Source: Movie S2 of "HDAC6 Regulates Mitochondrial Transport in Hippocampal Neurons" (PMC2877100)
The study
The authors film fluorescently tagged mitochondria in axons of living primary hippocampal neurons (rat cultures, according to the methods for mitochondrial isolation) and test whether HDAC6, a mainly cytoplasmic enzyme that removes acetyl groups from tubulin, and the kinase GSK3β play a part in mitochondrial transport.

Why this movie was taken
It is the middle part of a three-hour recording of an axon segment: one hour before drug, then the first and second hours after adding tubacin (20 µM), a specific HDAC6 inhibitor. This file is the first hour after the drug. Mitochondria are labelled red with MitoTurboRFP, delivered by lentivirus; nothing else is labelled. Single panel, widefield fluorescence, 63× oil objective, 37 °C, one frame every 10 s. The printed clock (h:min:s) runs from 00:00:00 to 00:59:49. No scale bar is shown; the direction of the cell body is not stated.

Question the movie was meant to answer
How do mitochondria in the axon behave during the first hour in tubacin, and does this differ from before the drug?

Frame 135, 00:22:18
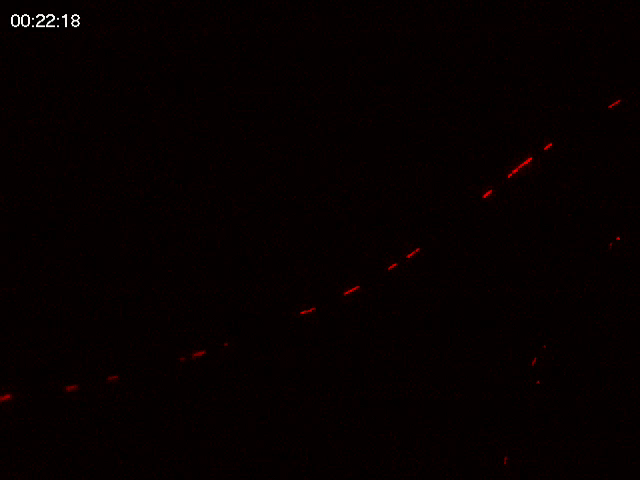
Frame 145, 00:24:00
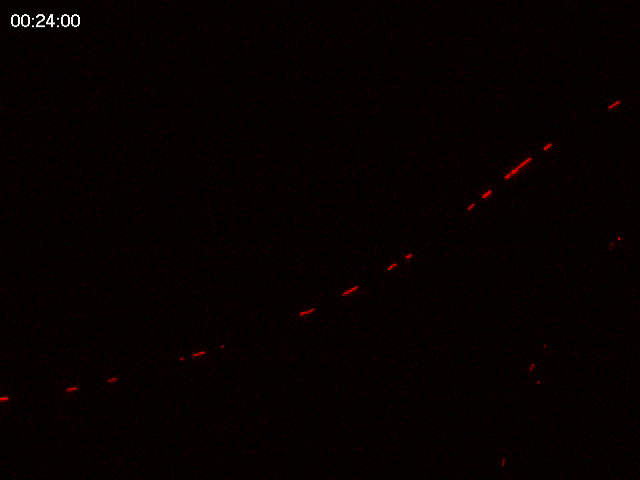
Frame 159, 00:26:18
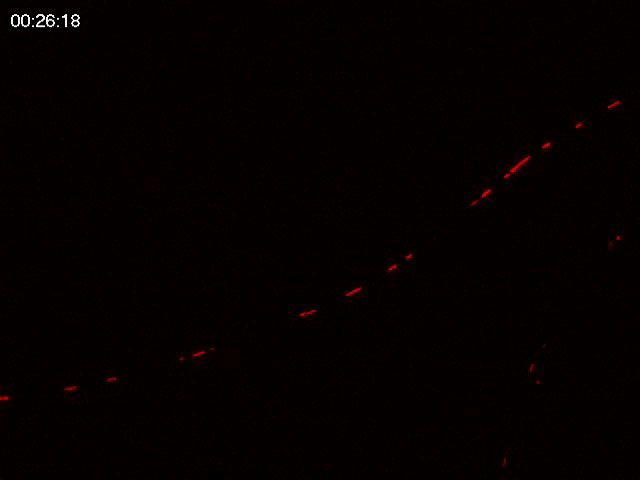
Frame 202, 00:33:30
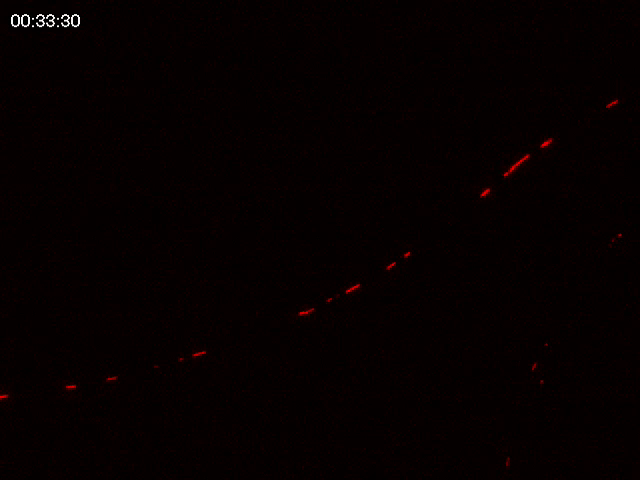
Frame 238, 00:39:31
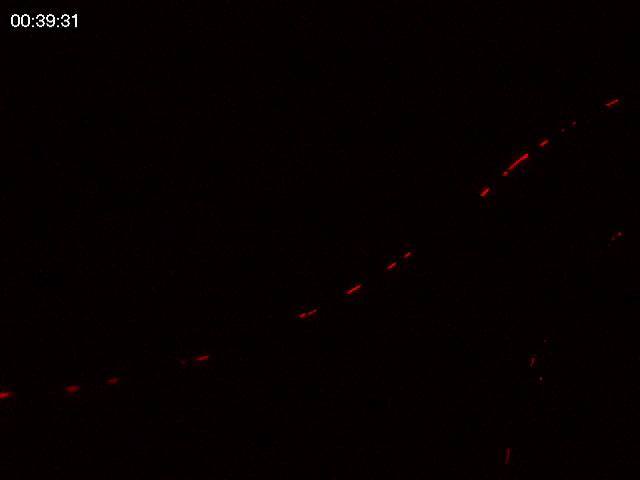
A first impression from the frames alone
A parked mitochondrion is pulled bodily, then splits; the outer half makes the hour's only clear reverse crossing and the stub never regrows. Frames: between about 20:30 and 22:08 both ends of the rod shift together, opposite to the convoy. At 22:48-23:08 the outer half leaves and runs past the whole upper cluster. The inner stub stays at the displaced site and remains about half the original length to 59:49, except when runners overlap it. Inference: joint displacement before parting favours one continuous organelle stretched between motors and an anchor and then cut, over two abutting organelles. It also means a parked mitochondrion can be a source of reverse cargo.

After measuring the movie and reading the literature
A parked mitochondrion shifts, splits, half runs away
In one axon filmed after an HDAC6 inhibitor, one long-parked mitochondrion slid half its length, paused about a minute, dimmed in the middle and separated; one half ran off against the main traffic and the other stayed behind.

What cannot be tested comes first: one matrix label cannot show that the two halves were continuous, and nothing in the movie reports force or DRP1. The one mechanical test available, whether the rod lengthened before it broke, came out against stretching.

The event itself is real, in one rod of one axon. The upper member of the middle pair is 13-15 px long in the hour before drug and up to frame 129. Between frames 129 and 132 both ends move about 7 px, roughly half a rod length, opposite to most traffic, while its neighbours do not jump. It rests about 70 s. In the last two frames its middle falls to 0.55 and 0.52 of the flanks; in 488 earlier frames it was never below 0.63. Other rods do sometimes fall that low by the same measure, so this rests on the rod's own history. At frame 139 there are two pieces. One runs at 9.7 px per frame through the upper cluster and out of view; the other stays, half as long, to the end. Together they hold 87-89% of the parent's normalised signal.

I read this as division of one mitochondrion and transport of one daughter (inference, about 70%). Two organelles abutting below resolution remain possible (about 25%). A recent docking is unlikely: nothing arrives in frames 100-138.

The pulling interpretation is weak. Length rose by at most 0.5 px and the trailing end moved first. An outer rod in this movie also shifts, rests and loses its leading half, in the other direction, but its shift is gradual and it was already in two segments at the start. None of five other movies shows the full sequence by eye; S1 has a split without a shift, before drug, and shifts without splits also occur. So slip does not predict division in general, and tubacin cannot be credited.

Two parts of the title need narrowing. Shorter reverse runs exist, so this is the only one seen leaving the main axon's far edge; and the stub is longer for a while in the next hour. 'Reverse' is not 'retrograde', since the cell-body side is unknown.

Fig. 1A plots the event without marking it; I found no description in the text. Exchange between parked and moving axonal mitochondria by fission is known (PMC4705540), as is division caused by pulling in cell lines (PMC10998583). What is left is one clearly resolved example with an unusual order of steps.

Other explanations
1. Two abutting mitochondria moving together, then uncoupling: about 25%. For: a sub-resolution gap cannot be excluded; missing signal. Against: parent dip never below 0.63 in 488 earlier frames, joint shift, constant length.
2. A runner docked, fused and left (kiss-and-run): under 5%. Against: no arrival in frames 100-138, no intensity gain, stub is half the parent. A small object did shuttle beside the rod at frames 65-85.
3. Drift, focus or spliced frames: under 2%. Neighbours did not jump.
4. Division with the shift incidental: a form of the best explanation, and more likely than the tension trigger on these data.
5. A tubacin effect: cannot be tested with one event; one split was seen before drug in S1.

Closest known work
NEAREST: PMC4705540 (passages opened): in fly larval axons stationary mitochondria regularly undergo fusion and fission with moving ones (27 of 35 events). Same: parked axonal mitochondrion exchanging with the moving pool by division. Differs: fly; no whole-body slip before division in the passages read.
PMC10998583 (passages opened): tensile force from recruited kinesin drives DRP1/MFF-dependent tail-autotomy fission in COS-7 and U2OS cells. Same: pulling before division is an established possibility. Differs: a thin tubule is drawn out first; no tubule or stretch is resolved here.
PMC8216566 (passages opened): model of exchange between parked and moving pools.
PMC4798454 (opened): abstract on the neuronal fusion-fission cycle.
PMC7896009 (passages opened): retrograde turnover in zebrafish; individual divisions could not be followed.
PMC3425572 (abstract opening only): HDAC6 inhibition and mitochondrial transport.
LEFT AS NEW: only the order slip, rest, waist, departure in a single rod, in a rodent axon.

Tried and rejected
Slip-then-split as a general rule: 36 seeds on the kymographs of S1-S3 were screened for joint shifts of both ends by 4 px or more. 17 were flagged (6 of 14, 6 of 11, 5 of 11), and the screen is contaminated by passing runners, merges and duplicate seeds, so it gives no rate. It found the known case (frame 129). It also flagged shifts without a split following, for example S1 rod 757 (frame 157, +4.5/+4.0, no shortening flagged); the S1 rod 632 split had no shift flagged.
Outer rod as a full replicate: demoted. Its shift is gradual (frames 4-28), it is two segments at frame 1, its intensity changes from 0.905 to 0.77 before the split, and staying plus leaving parts (0.386 + 0.295) are 85% of the parent 0.796.
Automated line search for reverse tracks: did not find the visible run, not used. First crop off target. No conversion to micrometres: no scale bar, binning unstated.

